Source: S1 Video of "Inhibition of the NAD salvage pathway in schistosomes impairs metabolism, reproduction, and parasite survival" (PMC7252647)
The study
The authors culture the parasitic flatworms Schistosoma mansoni and S. japonicum with FK866, a drug that inhibits NAMPT, an enzyme of the NAD salvage pathway. Some cultures also receive NMN (the product of NAMPT) or tryptophan (a precursor for de novo NAD synthesis). They test what this does to the worms' metabolism, reproduction, movement and survival.

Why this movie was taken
It is the vehicle control of a set of four videos; the others show FK866 alone, FK866 + Trp and FK866 + NMN. Adult female S. mansoni, 4-5 per well, were kept in 200 µl medium with vehicle (0.001% DMSO), refreshed every 48 h, and filmed on day 7 with an iPhone 7 attached to an inverted microscope (10x magnification). There is one panel, a round lit field on black, with no fluorescent marker. The first and last frames show different views. There is no printed clock or scale bar; frame interval and real duration are not stated. Smaller objects in the field are not labelled.

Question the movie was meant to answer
What do adult female worms look like, and how much do they move, if at all, after 7 days in vehicle?

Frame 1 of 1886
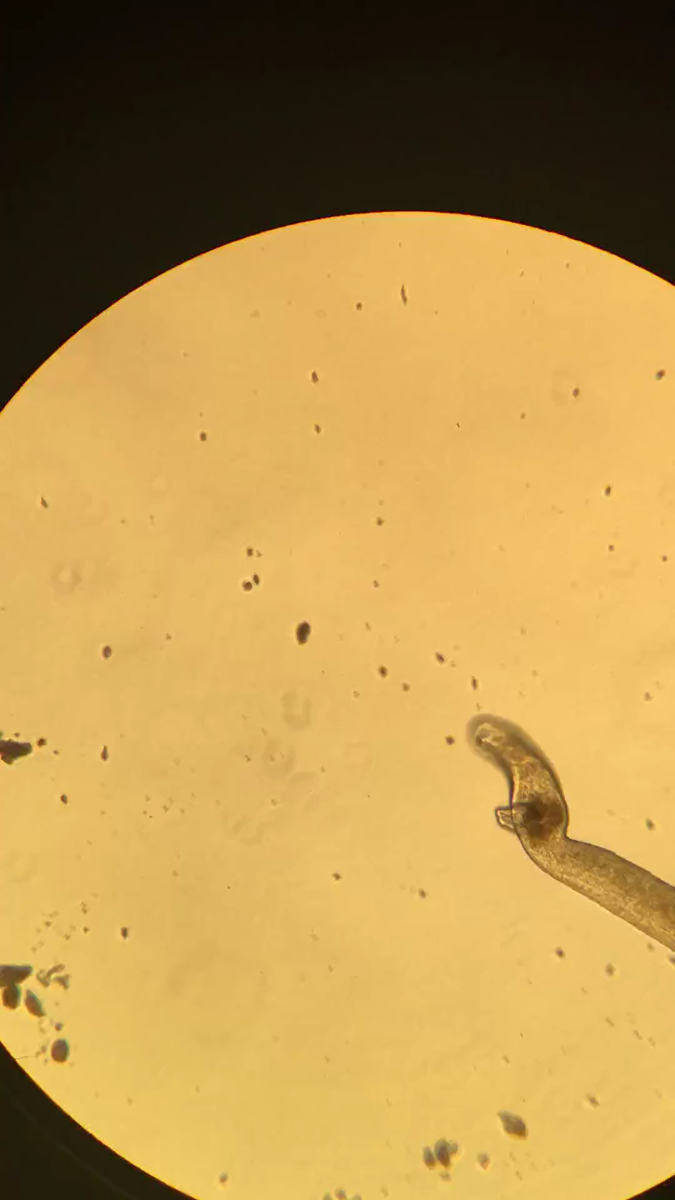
The animal is an adult female *Schistosoma mansoni*, a blood fluke that normally lives in its host's mesenteric veins, paired with a male. It grips with two muscular suckers, swallows blood into a blind gut, and bends and stretches through layers of circular and longitudinal muscle beneath a living syncytial tegument. Adult schistosomes are known to rely heavily on glycolysis, which needs NAD, and NAD is also consumed by signalling enzymes, so it must be continually remade. NAMPT salvages nicotinamide into NMN, the step FK866 blocks. Here the worms received only vehicle for 7 days, leaving that route uninhibited and giving the baseline for the drug-treated sets.

What lies in view is probably the worm's front end: the rounded tip would carry the oral sucker, and the small cup projecting from the body just behind it fits the ventral sucker. The dark patch beside it may be haem pigment in the gut, though overlapping tissue could also darken it. The body outline is smooth and continuous, with no obvious blebbing or breakdown, and the neck is bent. That fits a structurally intact worm, but one frame cannot show whether it moves. The scattered ovoid bodies might be eggs, gut contents or debris.

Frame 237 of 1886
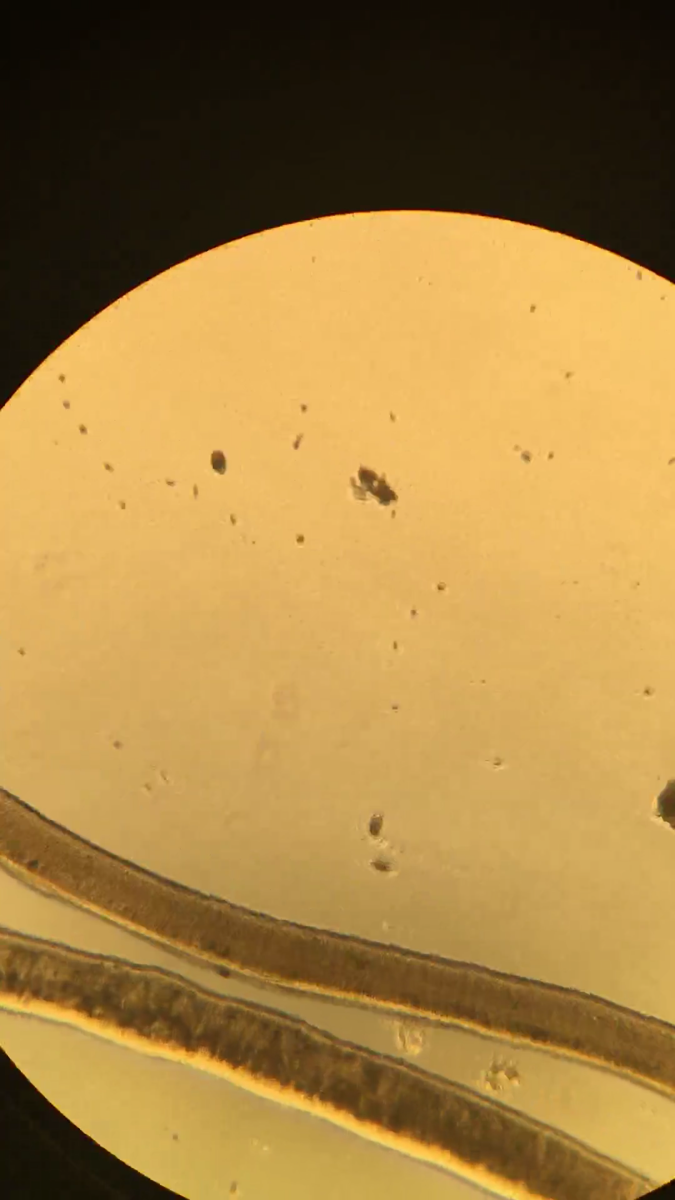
The female is neuromuscularly active: while the surrounding particles stay put, her head reaches out and then curls tightly beneath the neck, toward the side carrying the ventral sucker. She repeats this, with three curls roughly 25 to 30 frames apart and a full stretch between them. Such ventral flexion probably comes from longitudinal muscle shortening on that side, a searching or attachment movement, though no suction is visible. It settles the earlier question: this vehicle-treated worm moves and still has usable ATP.

The view then travels back along her body, so the later displacement says little about crawling. Behind the pale neck, dark, jagged gut contents fit haem pigment from digested blood. They flank a pale, granular swelling that is probably the ovary, since schistosome gut branches rejoin behind it. The more uniformly dense, cross-striated trunk farther back fits vitellaria, which supply yolk and eggshell material, but egg production is not seen. A second body, probably another female, lies alongside. Both outlines remain smooth and unbroken.

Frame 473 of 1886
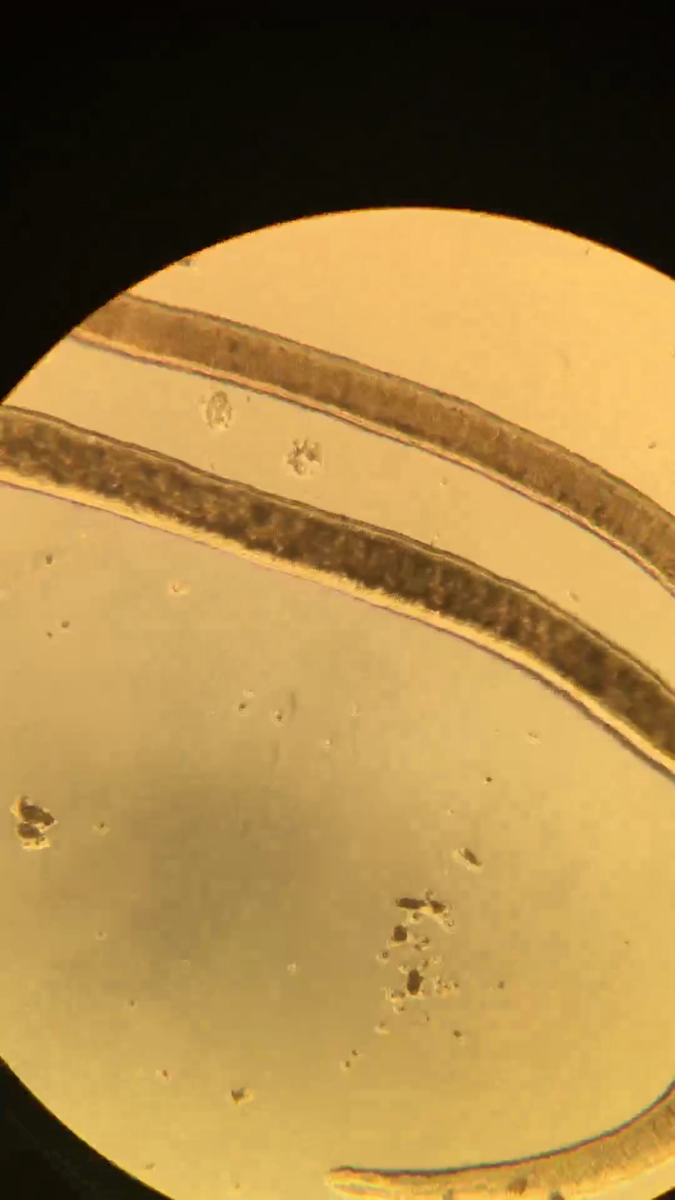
The females' muscle tone and body wall still hold, and their trunks bend more gently than the head did. Early in the interval the two neighbouring bodies draw apart, widening the gap around granular clumps that keep their spacing, then shift only slightly; most other displacement comes from the view travelling along them. Slow, unequal shortening of longitudinal muscle could produce this, although one worm may passively push the other.

The paler body arcs beneath its neighbour and ends in a smooth, tapered tip. No ventral sucker is visible there, so this is probably a tail. The neighbour is darker and mottled, with pale clefts between dense blocks inside a translucent body wall, fitting vitelline lobules overlying haem-filled gut. Its partner may have less gut pigment or less yolk tissue; vitellaria are known to regress in females kept without males, but this movie cannot separate these explanations. Neither tegument shows blebbing or rupture.

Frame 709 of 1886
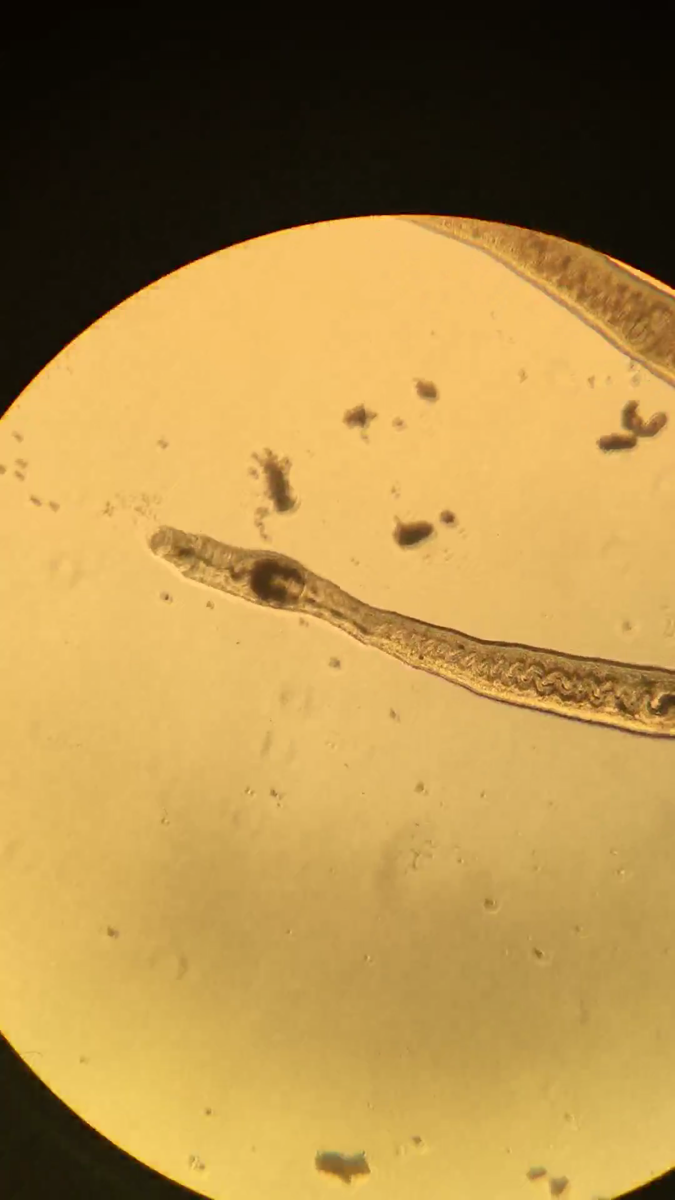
The females control their front ends finely, and the darker one seems to pump at her mouth. Just behind her oral sucker a bright lumen opens and collapses about every 8 frames (605–641), then less regularly, while her neck and the dish stay nearly still. This fits the sucker and anterior oesophagus taking in medium; feeding schistosomes are known to grab with the oral sucker about four times a second, filling the anterior oesophagus (PMC3723592). No swallowed bolus is seen, so feeding itself is a guess. Her head also sways on its neck, ending turned away from a nearby clump and nearly in line with her body.

Another front end, with its own gut-fork patch and ventral-sucker cup, passes through first (513–545). Against a dish clump it sweeps sideways by about five neck widths and draws back by about two. The neck moves with it, so the bend or pull lies farther back.

The darker female's horseshoe-shaped patch keeps its place behind her head, supporting haem pigment where the gut forks. Behind it, wavy paired bands are probably the two gut branches thrown into folds, as a partly shortened body would produce. Her neighbour draws away late in the interval and uncovers clumps that had been against her flank; they might be eggs or expelled gut material.

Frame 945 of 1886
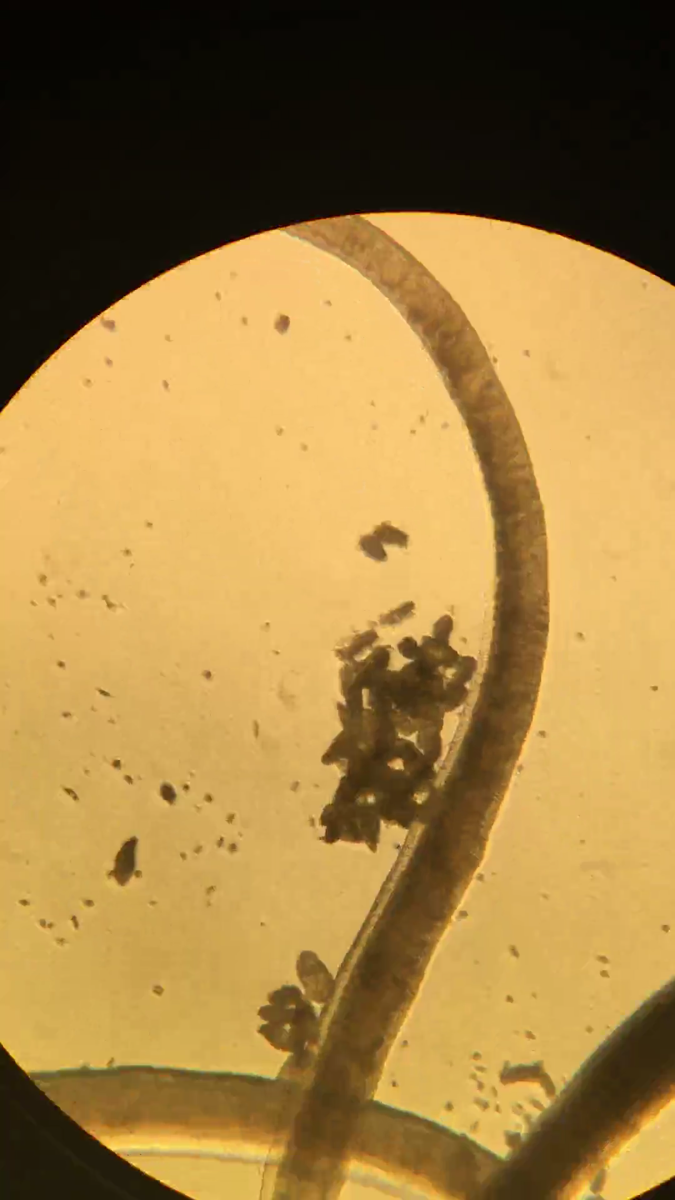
The female keeps fast, fine control of her front end: with the gut-fork patch fixed as a hinge, her head bends sharply to reach one nearby clump, then sweeps across to a second. This one-sided longitudinal contraction looks like searching, though no sucker attaches. After the view crosses bare dish, a hind body with a tapered tip holds a broad arc. Its tail draws back by about one and a half tail widths against the dish particles, and its flank eases off two ovals it had touched, while the trunk farther forward stays nearly still. Movement is therefore uneven, strongest at the head.

A dense cluster of similar-sized, ovoid bodies lies against this trunk, with others farther along the flank. Their uniform shape and size, somewhat shorter than the body is wide, favours eggs over expelled gut material, although no lateral spine is clearly resolved. If so, the females had enough yolk and eggshell supply to lay in culture, perhaps earlier in the week. No laying is seen, and the genital pore lies near the ventral sucker, so the cluster does not identify its mother. The trunk's dense, cross-striped interior still fits vitellaria.

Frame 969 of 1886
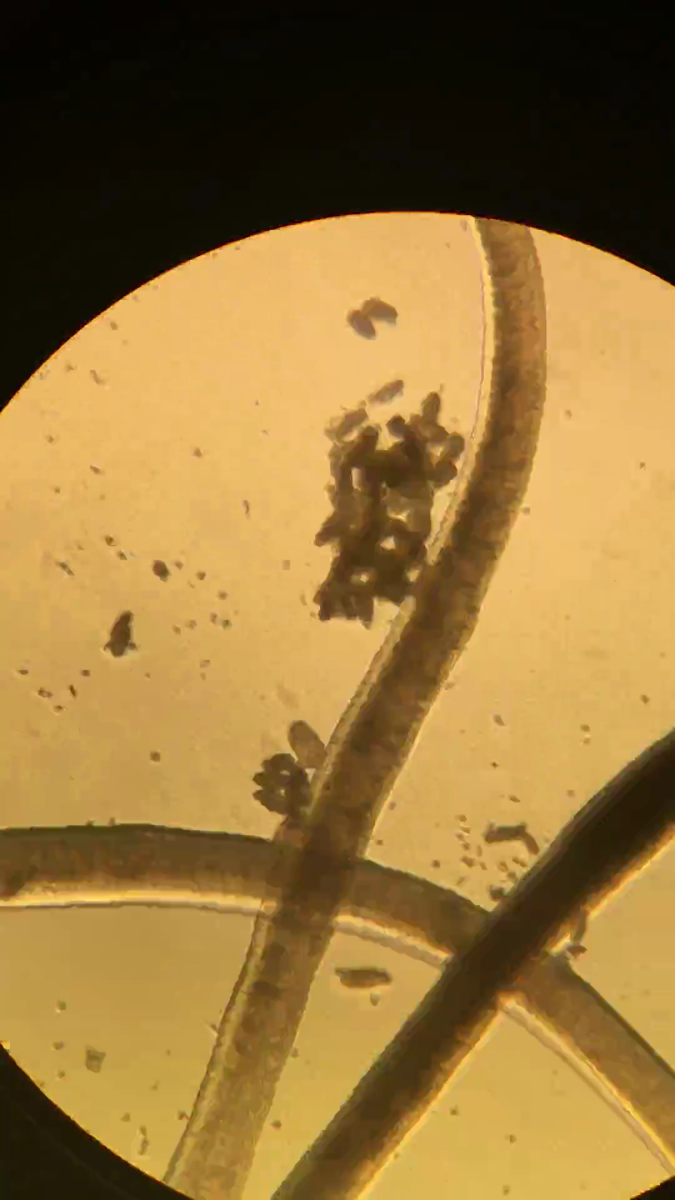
The females lie slack and crossed here, and movement is slight compared with the earlier head sweeps. The trunk stays beside the egg-like cluster while its upper arc opens a little, consistent with mild relaxation of longitudinal muscle on the inner side of the bend. The crossing bodies barely shift against the dish particles, so nearly all other displacement comes from the view travelling. A quiet trunk in such a short stretch does not mean failing muscle, given how actively the heads moved.

Three body lengths now cross, though loops of one worm could account for some of them. They differ in density: one is nearly opaque along its core, probably from haem-filled gut and vitellaria, although thickness and focus add to this. All keep smooth, unbroken margins. The smooth oval beside the smaller cluster is nearly as long as the trunk is wide and translucent inside, strengthening the egg interpretation, but no lateral spine is clear and no laying is seen.

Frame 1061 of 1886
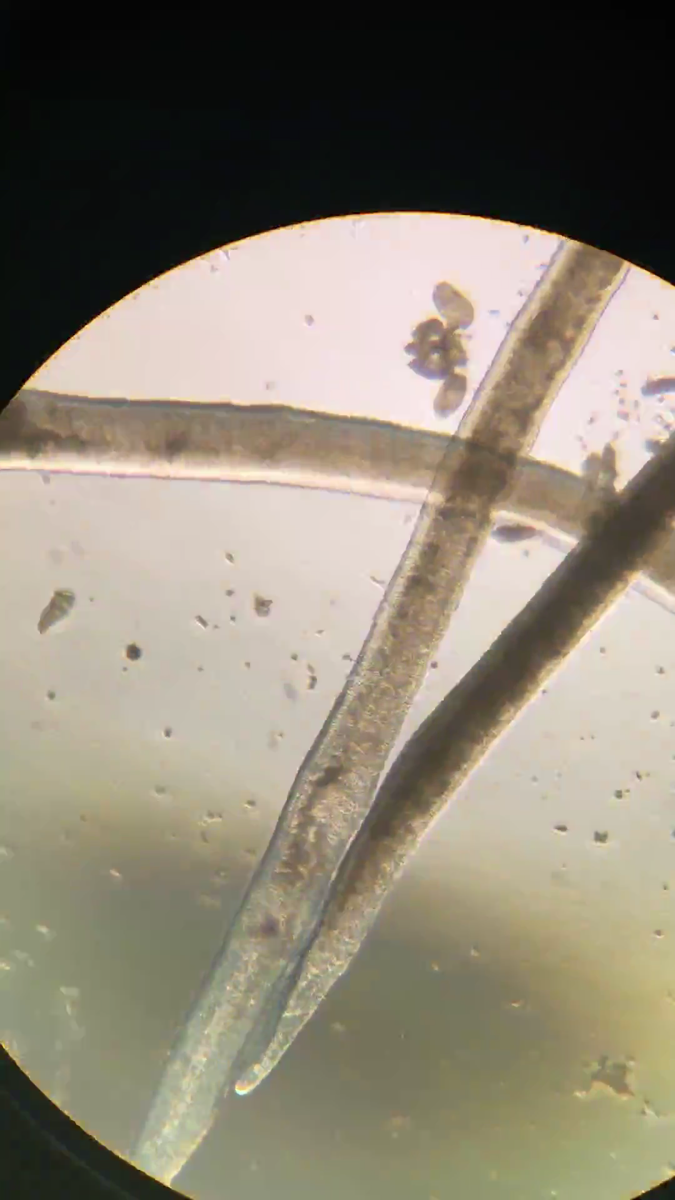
The females are still making slow, low-force shape changes. Against the dish particles, the dark body's tapered tail reaches slightly farther, while a shoulder on the pale body beside it flattens into a longer, narrower contour. Circular muscle squeezing while longitudinal muscle relaxes would produce both, pushing tissue and fluid lengthwise. The trunk also slides off the small egg-like cluster, exposing a second smooth oval, and the worm crossing it drifts toward another. One worm may be dragging the other at the crossing, so not all of this need be active.

The dense core of the dark female fades before her tail, leaving a pale, granular tip. That fits a blind gut ending short of the hind end, with vitellaria tapering off around it. Her partner holds only scattered dark fragments, probably residual haem pigment. The general lightening comes from camera exposure, so it does not show gut emptying. Both teguments remain continuous where visible.

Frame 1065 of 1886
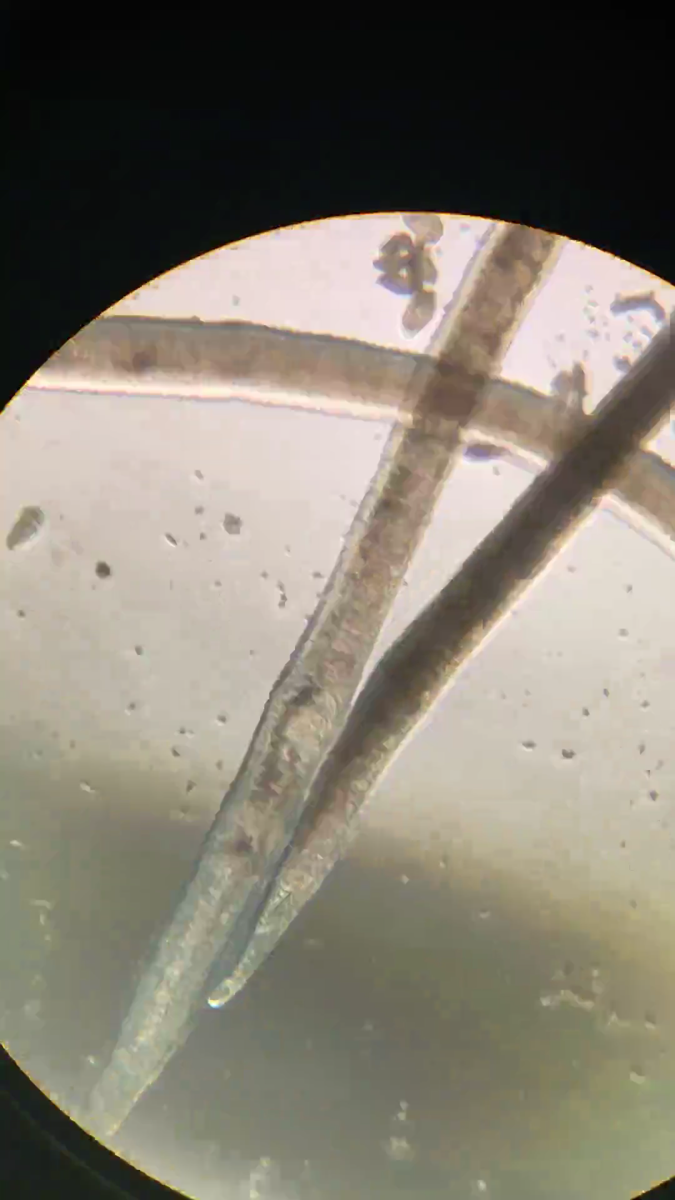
The females hold their posture over these few frames, with no movement that stands out from the view's rapid travel along them. The crossing bodies, the tapered tail tip and the egg-like ovals shift together with the dish particles, so there is no crawling or tail extension to report. Such a short pause fits muscle at resting tone and says nothing about paralysis, since these worms bent and reached earlier.

The view's travel shows more of the pale body, which narrows toward its far end and loses its dark fragments there, leaving only pale granular tissue. Although this resembles the pigment-free tail of the dark female beside it, a pale swelling flanked by dark gut fragments lies just behind and fits the ovary between the two gut branches. The narrowing part is therefore more likely her neck than a hind end, but its tip is not in view. Both body walls remain continuous; their softened texture comes from motion blur and is not evidence of tegument damage.

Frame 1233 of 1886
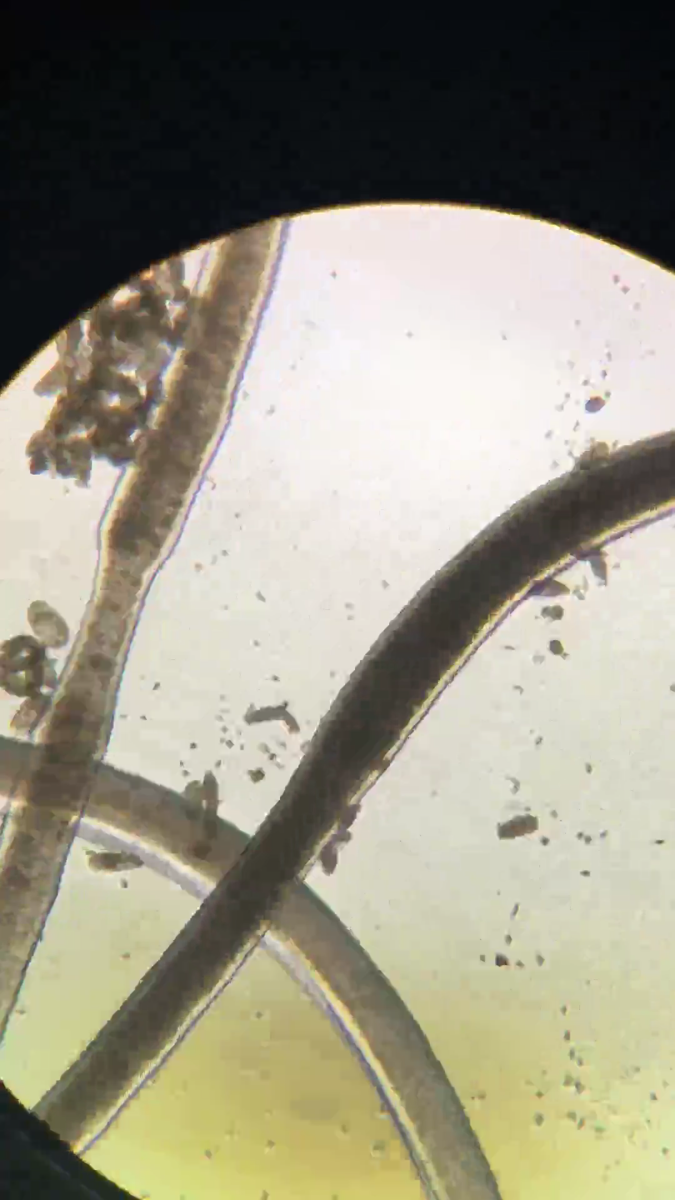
The paler female is squeezing herself in what looks like a peristaltic wave. A waist forms behind the gut-flanked swelling at the front of her trunk (about frame 1145), then travels toward the head, past dark gut fragments that become pinched into a thin line. Dish particles do not follow it, so the narrowing is her own. Circular muscle probably contracts locally while neighbouring segments bulge with displaced fluid and tissue; this could mix gut contents or aid elongation, yet she barely advances. By the end, a new waist has formed farther back beside the large egg-like cluster, suggesting repeated, coordinated contraction.

Her narrow end is her front: it continues into a neck with a dark, ring-like gut-fork patch and a pale head resting in a clump of egg-like bodies beside the well wall. A rounded chamber near the tip of that head keeps changing size, perhaps pumping at the mouth.

Her dark neighbour's tail also extends slowly, by more than a body width, before the view returns to her dense trunk. Both body walls stay smooth despite the deformation, so muscle and tegument remain functional after seven days in vehicle.

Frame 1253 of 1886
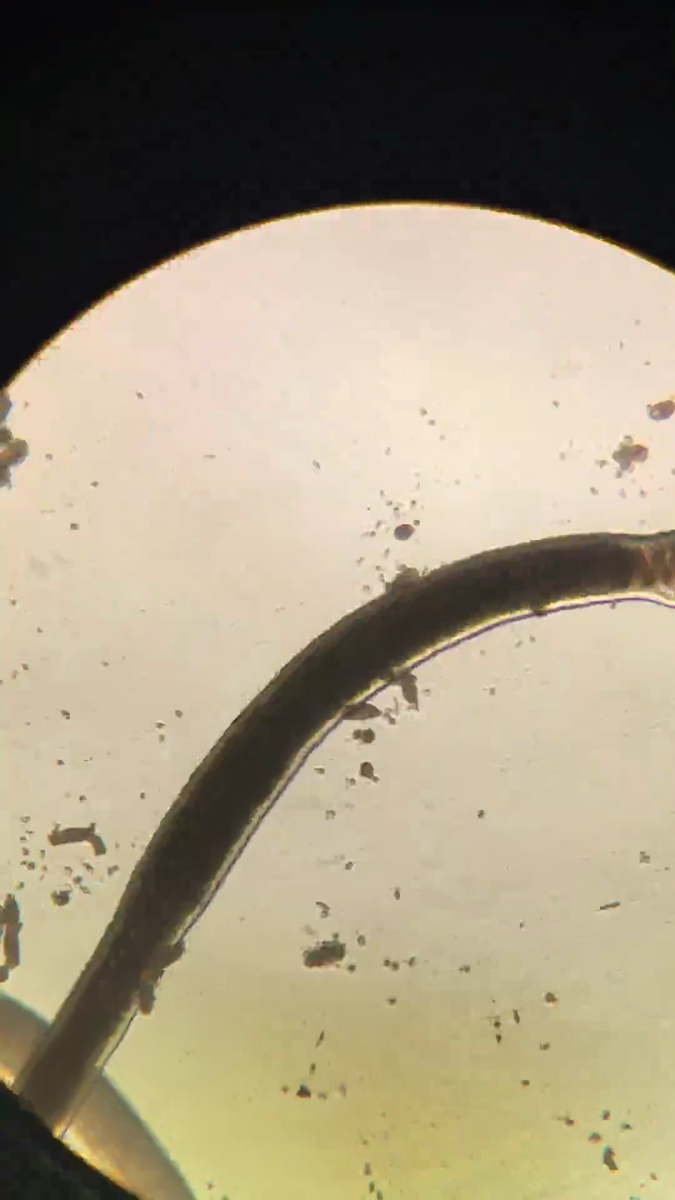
The females are bending separate parts of their trunks quickly, which still fits excitable muscle and usable ATP. The waisted pale female moves most: her hind trunk lies along one side of the large egg-like cluster, swings across it, and has cleared it before the view leaves her, while the cluster keeps its place among the dish particles. Longitudinal muscle shortening on one flank probably drives this. The crossing pale arc then slides sideways by roughly a body width, uncovering an egg-like clump it had overlapped, and the dark female's rear trunk tilts the same way. As these two touch where they cross, one may be dragging the other.

The dark female's forward trunk stays put. The view's travel toward her front shows the dense interior ending sharply at a paler, streaked segment. This probably marks the front limit of vitellaria and joined gut, close to the ovary, though a local constriction could contribute. Her body wall remains continuous.

